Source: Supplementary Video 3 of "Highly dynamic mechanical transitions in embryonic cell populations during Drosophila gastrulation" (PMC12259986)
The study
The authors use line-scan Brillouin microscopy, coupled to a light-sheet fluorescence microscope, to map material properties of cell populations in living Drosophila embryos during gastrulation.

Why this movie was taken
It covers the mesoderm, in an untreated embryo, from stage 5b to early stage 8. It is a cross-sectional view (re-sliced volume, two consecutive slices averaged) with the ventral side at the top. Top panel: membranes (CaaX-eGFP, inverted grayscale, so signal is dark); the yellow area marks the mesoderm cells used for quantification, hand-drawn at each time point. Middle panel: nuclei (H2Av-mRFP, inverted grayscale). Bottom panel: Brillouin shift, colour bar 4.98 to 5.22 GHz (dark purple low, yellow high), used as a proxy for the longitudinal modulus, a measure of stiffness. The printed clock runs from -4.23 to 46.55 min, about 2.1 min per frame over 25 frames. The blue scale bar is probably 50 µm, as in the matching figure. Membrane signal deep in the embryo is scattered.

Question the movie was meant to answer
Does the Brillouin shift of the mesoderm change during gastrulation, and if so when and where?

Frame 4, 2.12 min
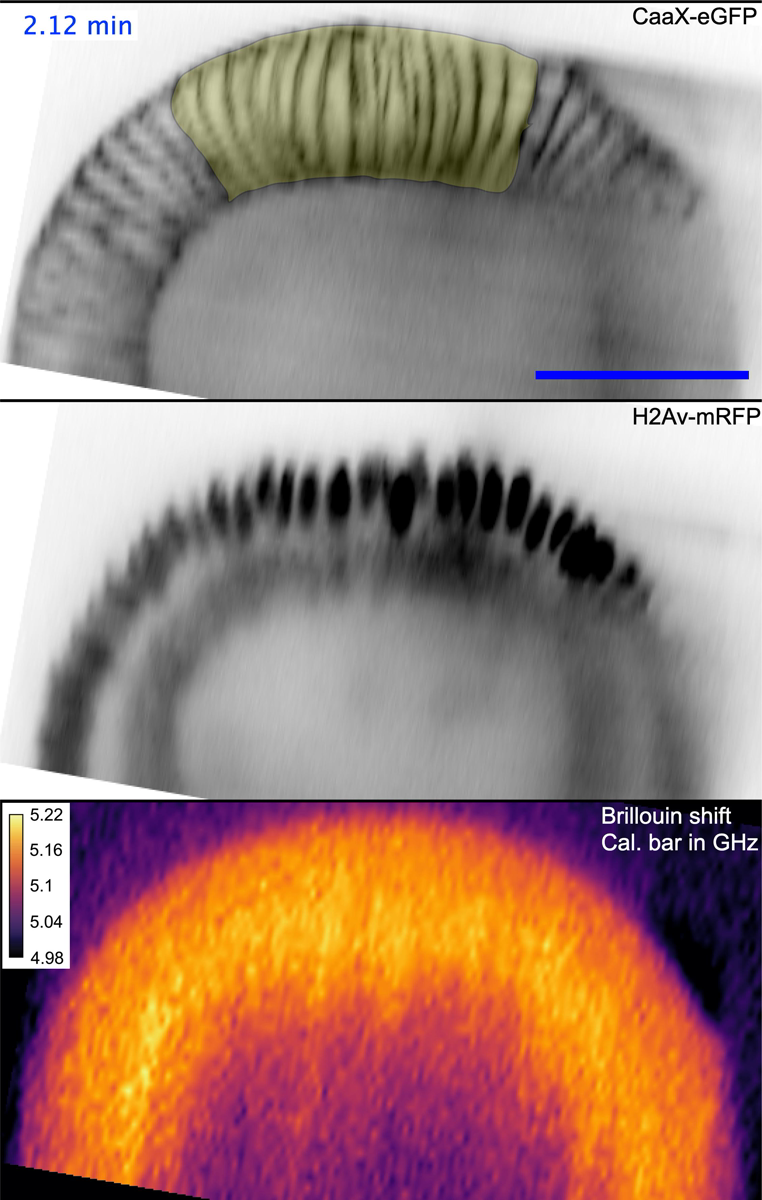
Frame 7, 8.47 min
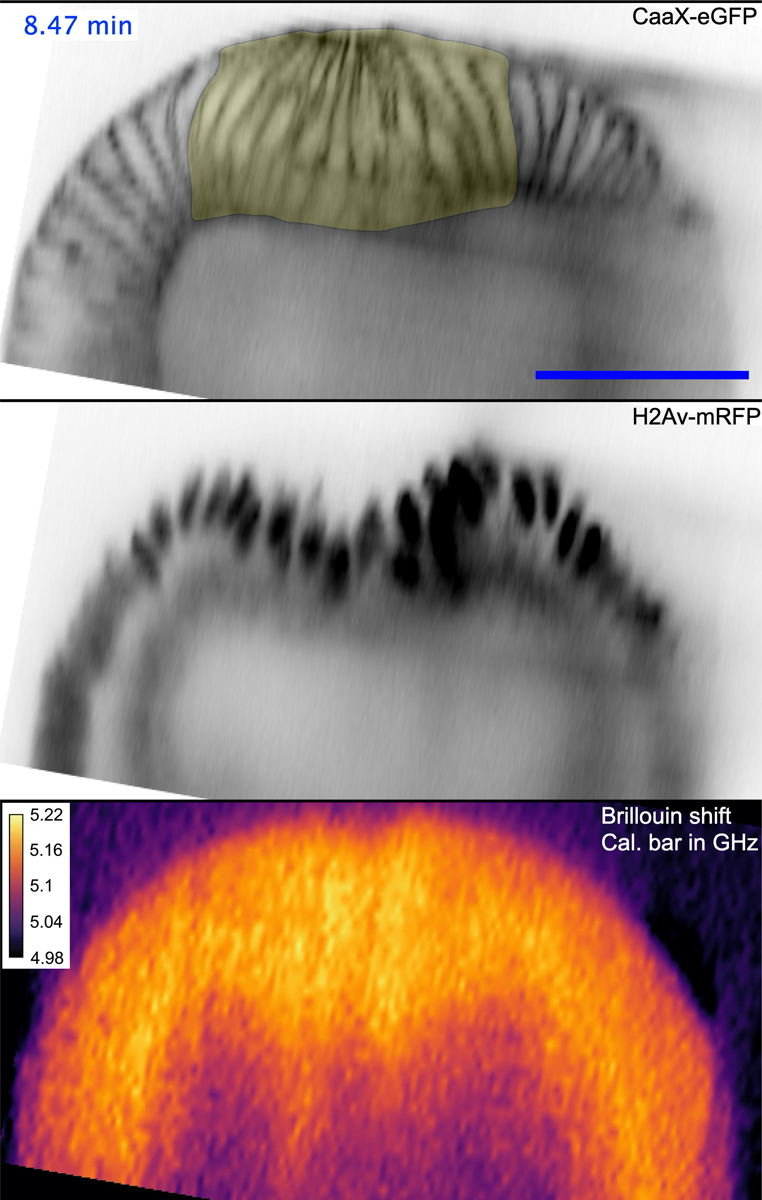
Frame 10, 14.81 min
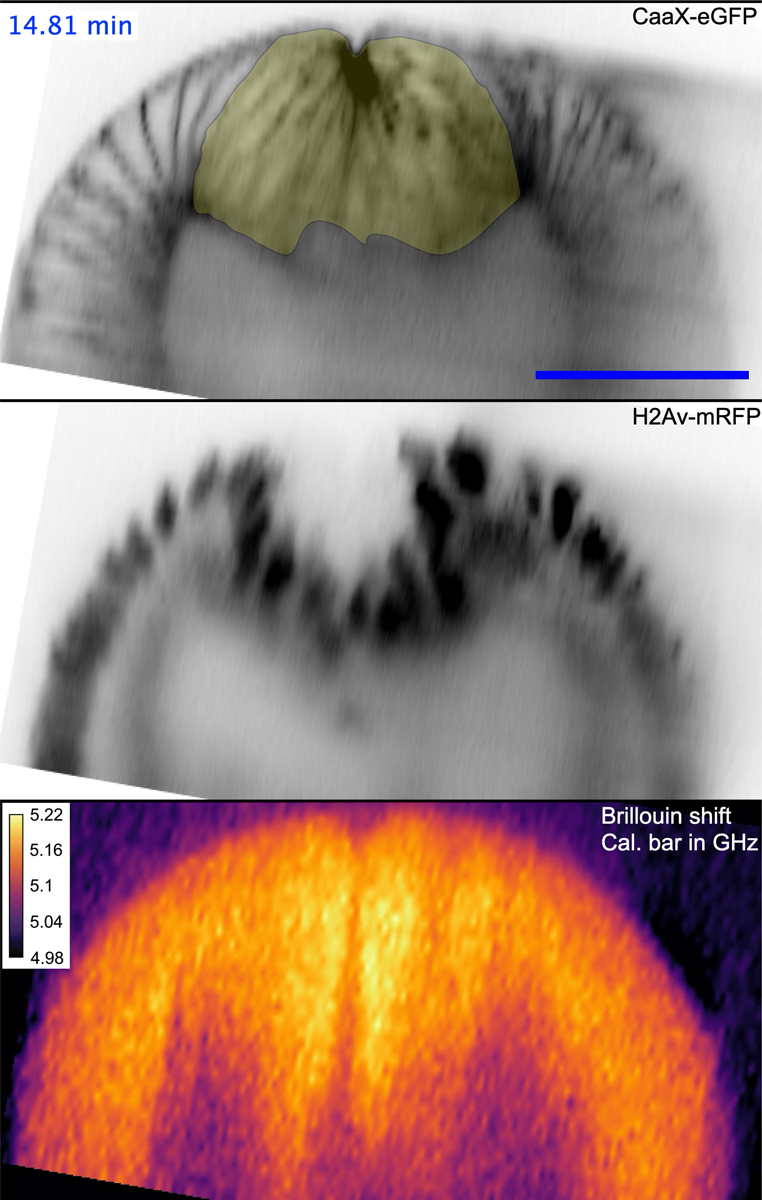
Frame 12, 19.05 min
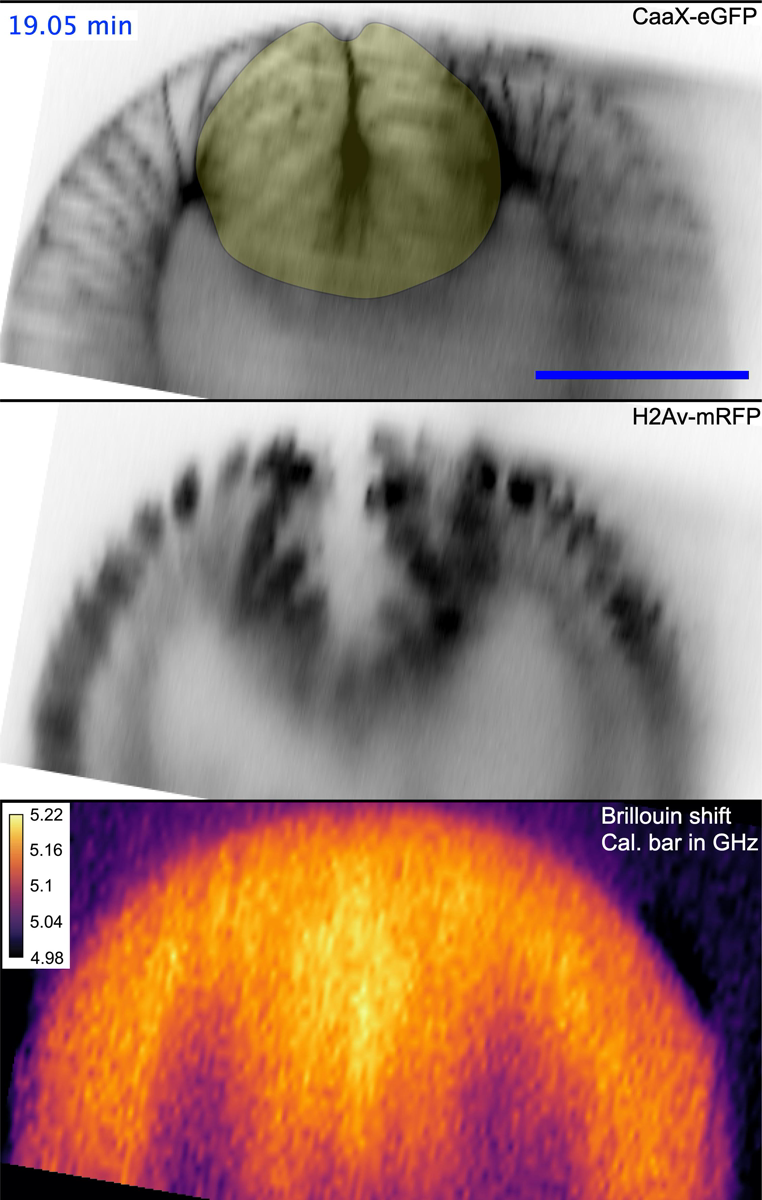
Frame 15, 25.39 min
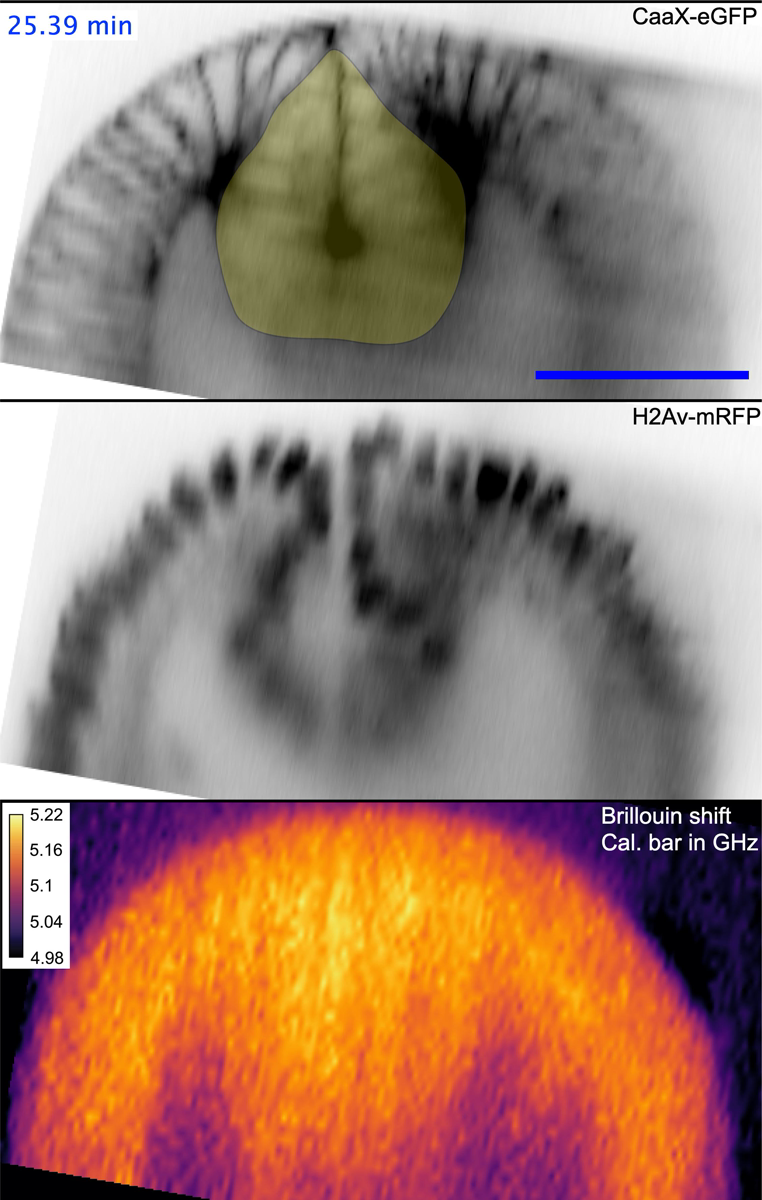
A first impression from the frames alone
The high Brillouin shift fills a nucleus-free subapical cytoplasmic zone rather than the apical cortex. Seen: as the H2Av-mRFP nuclei sink from a V into a basin, the highest shifts occupy much of the cleared cytoplasm beneath the CaaX-eGFP apical cluster, and part runs down through the nuclear row. The zone is far larger than the membrane cluster. Known: the contractile actomyosin of these cells is concentrated medial-apically. Inference: cortical tension alone is a poor fit, so aligned microtubules, crowding or ER/organelle packing of the subapical cytoplasm are better candidates. Removing nuclei could also change the average shift simply through composition.

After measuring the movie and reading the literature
Furrow stiffness signal sits beneath constricting cell tips
In one fly embryo the strongest Brillouin (stiffness-proxy) signal becomes concentrated in the cytoplasm left behind as nuclei sink (over-represented there in 5 of 5 frames, holding most of the hottest pixels in 3 of 5), as the source paper already reports.

The decisive tests of cause were not possible here: no microtubule, ER or refractive-index signal is registered with the Brillouin map in this embryo. What can be judged is position, in one embryo over five frames.

When ventral cells constrict their tips, their nuclei sink and leave a tall nucleus-free region. Before folding, 77% of the hottest tenth of central mesoderm pixels lie basal to the nuclei. In frames 7-11 the clear zone is enriched about two-fold in 5 of 5 frames and holds most hot pixels in 3 of 5 (9-11: 59-71%); in frames 7-8 the nuclear row holds slightly more. The clear zone rises about 23 MHz from frame 3, the nuclear row 9 MHz. Within the midline band the contrast is weaker: equal in frame 7, slightly reversed in frame 11. 'Fills the zone, with part running through the nuclei' is therefore fair.

'Rather than the apical cortex' cannot be shown: the outer edge is 10-15 µm wide in frames 7-10 and the authors cannot resolve the cortex. Cortex alone is a poor fit, because the rise is deep.

Nuclear departure alone falls short: the late clear zone reaches 5.185 GHz, 11-14 MHz above the highest pre-folding cytoplasm, unless sub-apical cytoplasm differs.

One caveat emerged. The bright columns tilt the same way in 4 of 4 fitted frames while membranes fan in mirror image, and the excess continues below the drawn basal edge. I infer that the imaging axis helps shape the columns; other movies did not confirm this. Back-scatter detection makes it unlikely to create the rise.

Bright central columns are visible in control embryos of 5 of 5 other movies; nuclear placement repeats in 1 of 1 with a nuclear marker. The Colcemid control is imperfect: that embryo had a column before folding, with peak contrast as high as its control and only a smaller gain.

The source paper reports this finding: sub-apical top-4% pixels (Fig. 2b, SV7), larger than apical actomyosin (Fig. 3a, SV8), with aligned microtubules (Fig. 4) and a Colcemid drop in maximum rise from 25.9 to 16.4 MHz. It excludes lipid droplets and argues against crowding without measuring refractive index or density. Most of the rise survives the drug, and the authors allow an indirect effect. The observation is real and already published; direct stiffening by microtubules remains inference.

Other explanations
1. Composition only (nuclei leave, ordinary cytoplasm remains). For: clear zone exceeds the nuclear row by zone means in frames 7-11. Against: the highest pre-folding zone, basal cytoplasm, averaged 5.171-5.174 GHz in frames 1-5, and the later clear zone reaches 5.185, 11-14 MHz more; the nuclear row also rises 9 MHz (13 at the midline). One embryo, and basal and sub-apical cytoplasm may differ. As sole cause 0.15.
2. Crowding or ER/organelle packing changing refractive index or density. Unmeasured. The authors argue against protein build-up from constant volume and similar proteomes and exclude lipid droplets; I found no ER or mitochondrial test. As a major contributor 0.3.
3. Optical column or smear below the furrow. For: shared tilt on both sides, similar texture in left yolk, dark midline stripe, continuation below the drawn basal edge, a pre-folding column in the Colcemid embryo. Against: back-scatter detection, a geometry described as inherently insensitive to refraction. Shapes the columns 0.6; creates the main rise 0.12.
4. Apical cortical tension alone. Against: the rise fills 15-30 µm depth while actomyosin stays apical. A cortical part is unresolved. As sole cause 0.05.

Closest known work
Nearest, opened: PMC12259986 (the source): same place, time, exclusion of actomyosin and microtubule explanation. Left as new: only my zone-by-zone numbers, the 11-14 MHz bound on nuclear composition, and the tilt check, all in one embryo. PMC10172129 (opened, passages): same group, 10-20 MHz transient rise in the mesoderm averaged over cells; no sub-apical localisation in the passages read. PMC8816383 (opened, passages): HeLa nucleoplasm has lower density but higher longitudinal modulus than cytoplasm, and neglecting refractive index and density can mislead; different cells. PMC9823106 (not opened, abstract only): Brillouin time-lapse of chick neural tube closure.

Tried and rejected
Cortex-only origin: rejected as sole cause; the apical 5 µm itself cannot be judged. Colour clipping: rejected. Refraction changing the scattering angle: downgraded once Methods showed back-scatter collection. Panel-edge fit for the instrument axis: failed (fit -45.6° on overlay pixels). Sigma-8 tilts outside the bands follow tissue gradients; not used. Automated repeats: SV7 depth fractions .38-.47 during folding vs .35 before, not informative without straightening; tilts -5 to +7° in SV7, -20 to -1° in SV8, incoherent in SV10 control; SV8 peak hardly changes (5.218 to 5.222) though contrast over the median rises from 14 to 31 MHz. From frame 12 nuclei wrap round and the zone finder is unreliable, so those values are not used.

